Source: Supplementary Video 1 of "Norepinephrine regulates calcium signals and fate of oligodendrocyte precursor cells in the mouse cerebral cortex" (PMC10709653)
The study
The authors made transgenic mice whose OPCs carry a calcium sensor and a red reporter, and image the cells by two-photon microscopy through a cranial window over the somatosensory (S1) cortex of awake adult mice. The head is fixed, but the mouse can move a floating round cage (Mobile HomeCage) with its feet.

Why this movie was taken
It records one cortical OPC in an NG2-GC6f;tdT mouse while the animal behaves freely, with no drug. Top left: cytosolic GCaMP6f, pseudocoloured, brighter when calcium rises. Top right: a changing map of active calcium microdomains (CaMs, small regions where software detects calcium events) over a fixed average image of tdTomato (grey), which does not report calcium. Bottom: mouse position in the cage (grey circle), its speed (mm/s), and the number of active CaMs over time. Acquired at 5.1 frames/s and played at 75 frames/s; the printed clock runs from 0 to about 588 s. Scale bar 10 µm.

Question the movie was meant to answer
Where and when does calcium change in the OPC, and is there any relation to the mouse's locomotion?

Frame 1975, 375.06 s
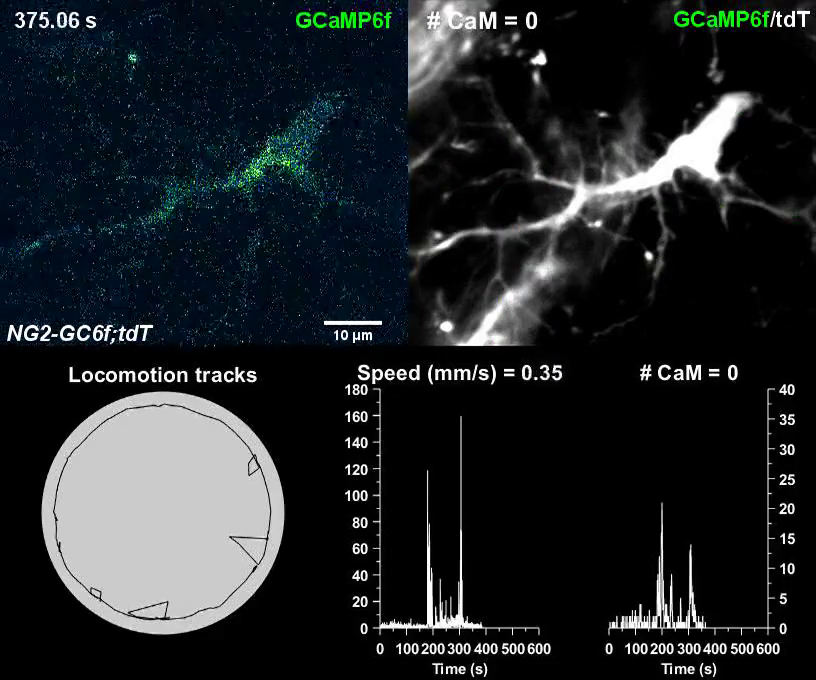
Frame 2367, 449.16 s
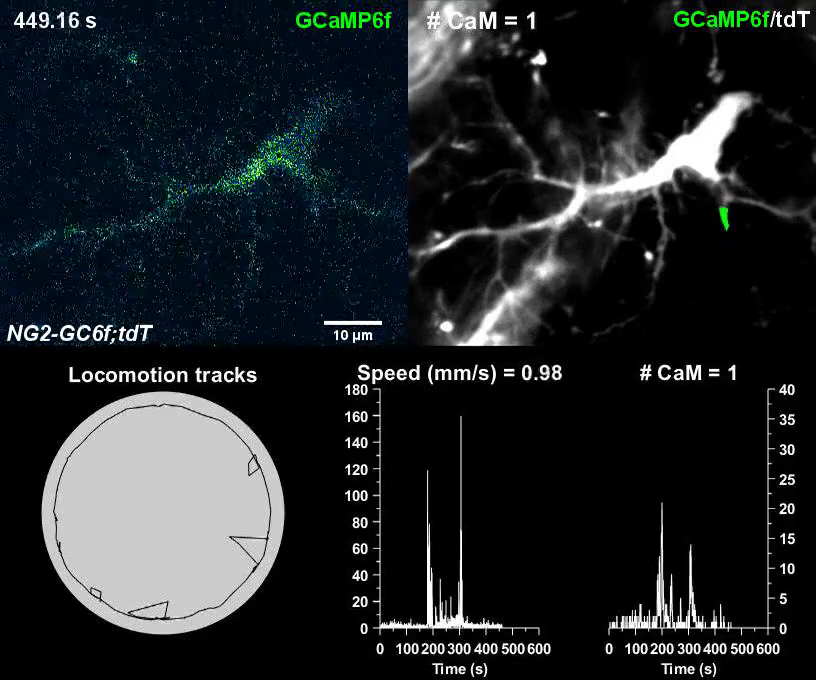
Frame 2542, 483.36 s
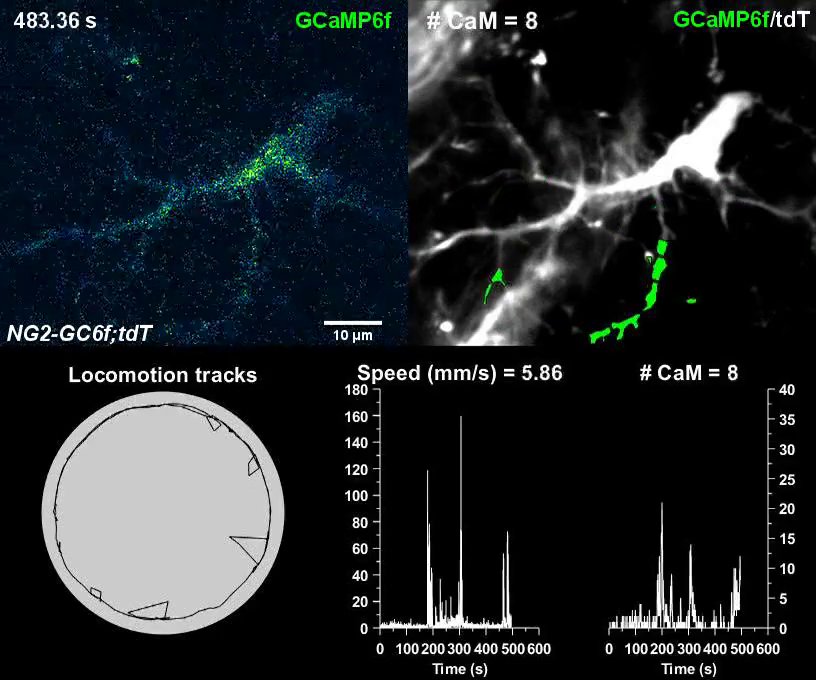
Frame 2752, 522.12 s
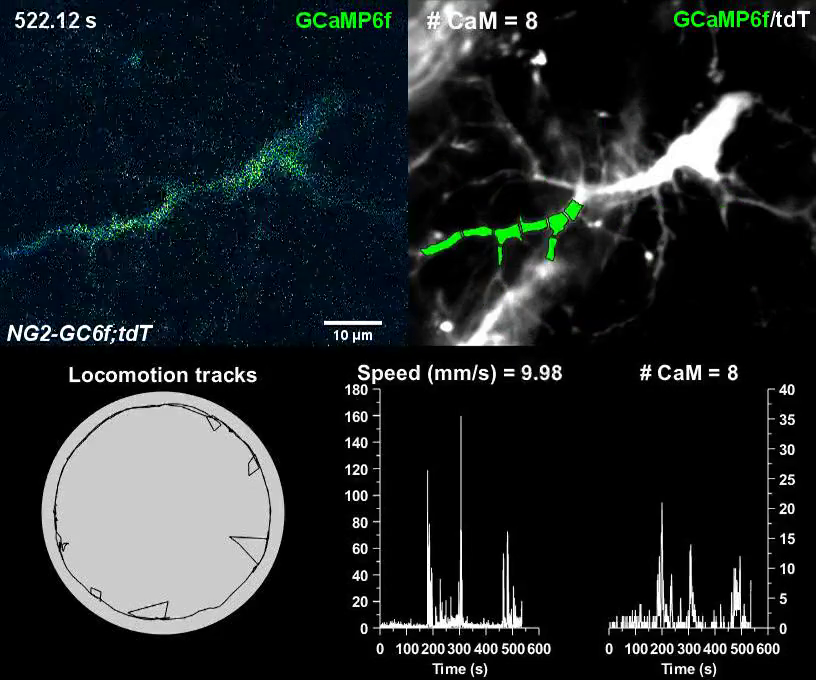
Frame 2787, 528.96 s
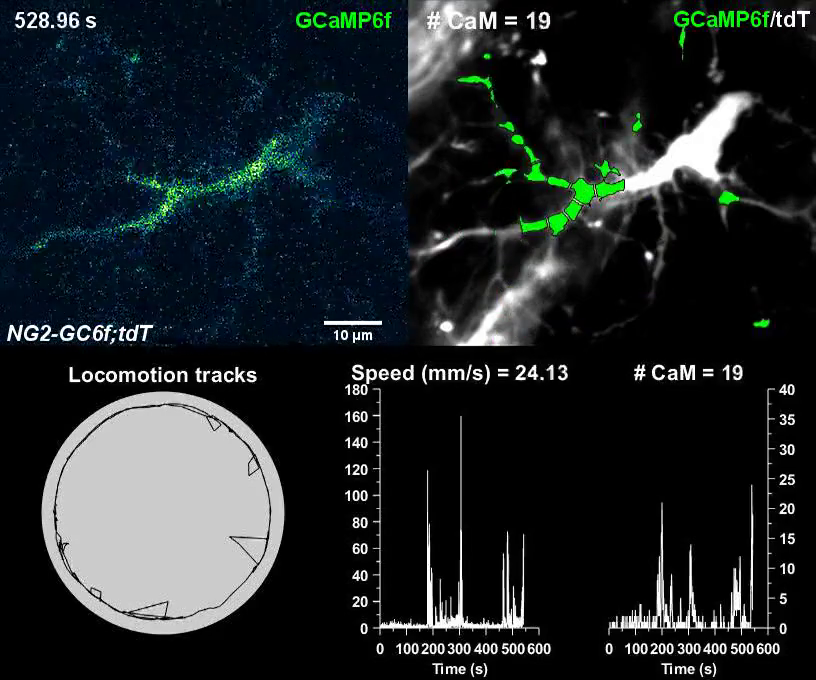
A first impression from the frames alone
A bright main-branch event occurs about a second before the mouse moves. Frames: sites appear at 450.30 s and the distal main branch glows intensely at 451.44 s with speed near 1 mm/s; movement at 43.49 mm/s shows at 452.58 s. Running cannot have caused it. Established: noradrenergic and cholinergic axon activity in mouse cortex rises before walking. Inference: the OPC may read arousal or movement preparation rather than movement itself. A spontaneous event that happens to fall there, undetected body movement, or a display delay in the speed track remain possible.

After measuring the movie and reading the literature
Calcium flash before running: probably a timing mismatch
In this movie one branch of a brain precursor cell flashes with calcium up to a second before the displayed speed rises, but the paper's own plot of the same recording puts that one flash just after the mouse starts moving, so the apparent lead is probably a timing mismatch in the video.

The decisive test, raw timestamps with body and pupil video, is not available, so the cause stays untested.

What the first reader saw is on the screen, once, in one cell. At 450.30 s three sites light up; at 451.44 s the distal main branch is 2.8 times brighter while the printed speed is near 1 mm/s; at 452.58 s it reads 43.49. Soma and background stay flat, so this is a local calcium rise. It is unusual: in 308 s of rest the branch shows no other event of this size, and its remaining large events lie in or after displayed running.

The step from "before the speed number" to "before movement" does not hold. Figure 2 of the paper plots the same recording. There, traces 1 and 2 peak inside bout 8, about 2.5-3 s after its onset by eye. Movie and figure disagree in the same direction in 4 of 4 places compared: roughly 1 s in bout 2 (within reading error), 3 s in bout 6, 3-4 s in bout 8 and 4 s in bout 11. The bout 11 zoom has a 5 s scale bar, and the interval between its two large calcium bursts, 14.2 s, matches the movie; it is therefore the speed, not the calcium, that sits differently. A clock-rate error could explain this: the printed clock advances 0.19 s per frame, not the 0.196 s of 5.1 Hz. That cause is inferred, and the figure could be the faulty one.

Brain motion was tried as an independent clock. The image jolts by 1.6 pixels in the flash frame, more than any of 367 frames away from running. But such jolts accompany only 2 of 7 displayed onsets, one of them with no lead, and late in the movie displacement does not track speed at any lag. This supports early body movement at this event but does not settle the alignment.

Against my reading, calcium counts before displayed onset are raised in this movie and in 3 of 3 others measured, including noradrenergic fibres. With three to five onsets each and a shared display, preparation and display lag predict the same. Against preparation, the clean first bout at 173.3 s had 0-1 sites beforehand.

The paper reports OPC maxima about 4 s after onset, and its latency axis starts at zero, so a lead was not examined. Noradrenergic axons precede pupil dilation by about a second, so an arousal-driven OPC event is possible; I give it about 10%.

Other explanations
A. True pre-movement arousal/noradrenaline event (about 12%). For: no comparable distal event in 308 s of rest; noradrenergic axons lead pupil dilation by about 1 s. Against: Fig. 2i puts it after onset; OPC maximum usually about 4 s after onset; n = 1 event; at the clean first bout (173.3 s) there were 0-1 CaMs beforehand, and none just before 288.4 s. B. Spontaneous resting event by chance (about 10%). For: 3.3% of resting 2.4-s windows hold >=4 CaMs and 8.5% >=3; groups at 115, 262 and 410 s. Against: none involves the distal branch at this size. C. Motion or focus artefact faking brightness (about 3%). For: a jolt in the same frame. Against: one branch rises 2.8-fold and decays while soma and background stay flat. D. Other sensory or brain-state drive (about 5%): untestable without face, whisker or body video.

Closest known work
PMC10709653 (source, opened): same cell; OPC calcium rises with locomotion through norepinephrine, maximum about 4 s after onset; noradrenergic fibres peak within 300 ms. PMC5105162 (opened, passages): noradrenergic axon activity precedes pupil dilation by about 0.98 s, cholinergic by 0.52 s; axons, not OPCs. PMC10238096 and PMC10089924 (abstracts only): noradrenergic/cholinergic axons and astrocytes follow arousal; not OPCs. Left as new: nothing established; an OPC response before movement would be new if shown with verified timing.

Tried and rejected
Global brightening or refocus: rejected, soma and background flat. Hidden displayed movement in skipped frames: no bar above 5 mm/s. Pre-onset statistics (onset after 10 s quiet, max CaM in preceding 2.4 s, against random resting windows): main 1, 4, 8 (p 0.002); Video 2 4, 1, 3 (p 0.011); Video 3 1, 4, 1 (p 0.010); Video 4 noradrenergic fibres 3, 8, 21, 13, 45 (p 0.008). These favour activity before displayed onset but not a cause: 3-5 onsets each, thresholds chosen after viewing, overlapping rest windows, shared pipeline, and digit reading imperfect (missed speeds above 100 in Video 2); the main onset at 468.5 s follows the previous bout by 12 s. Image jolts as an independent clock: inconclusive, 2 of 7 onsets. Straight-line fit of plot time to clock (1.012) too coarse to fix an offset.

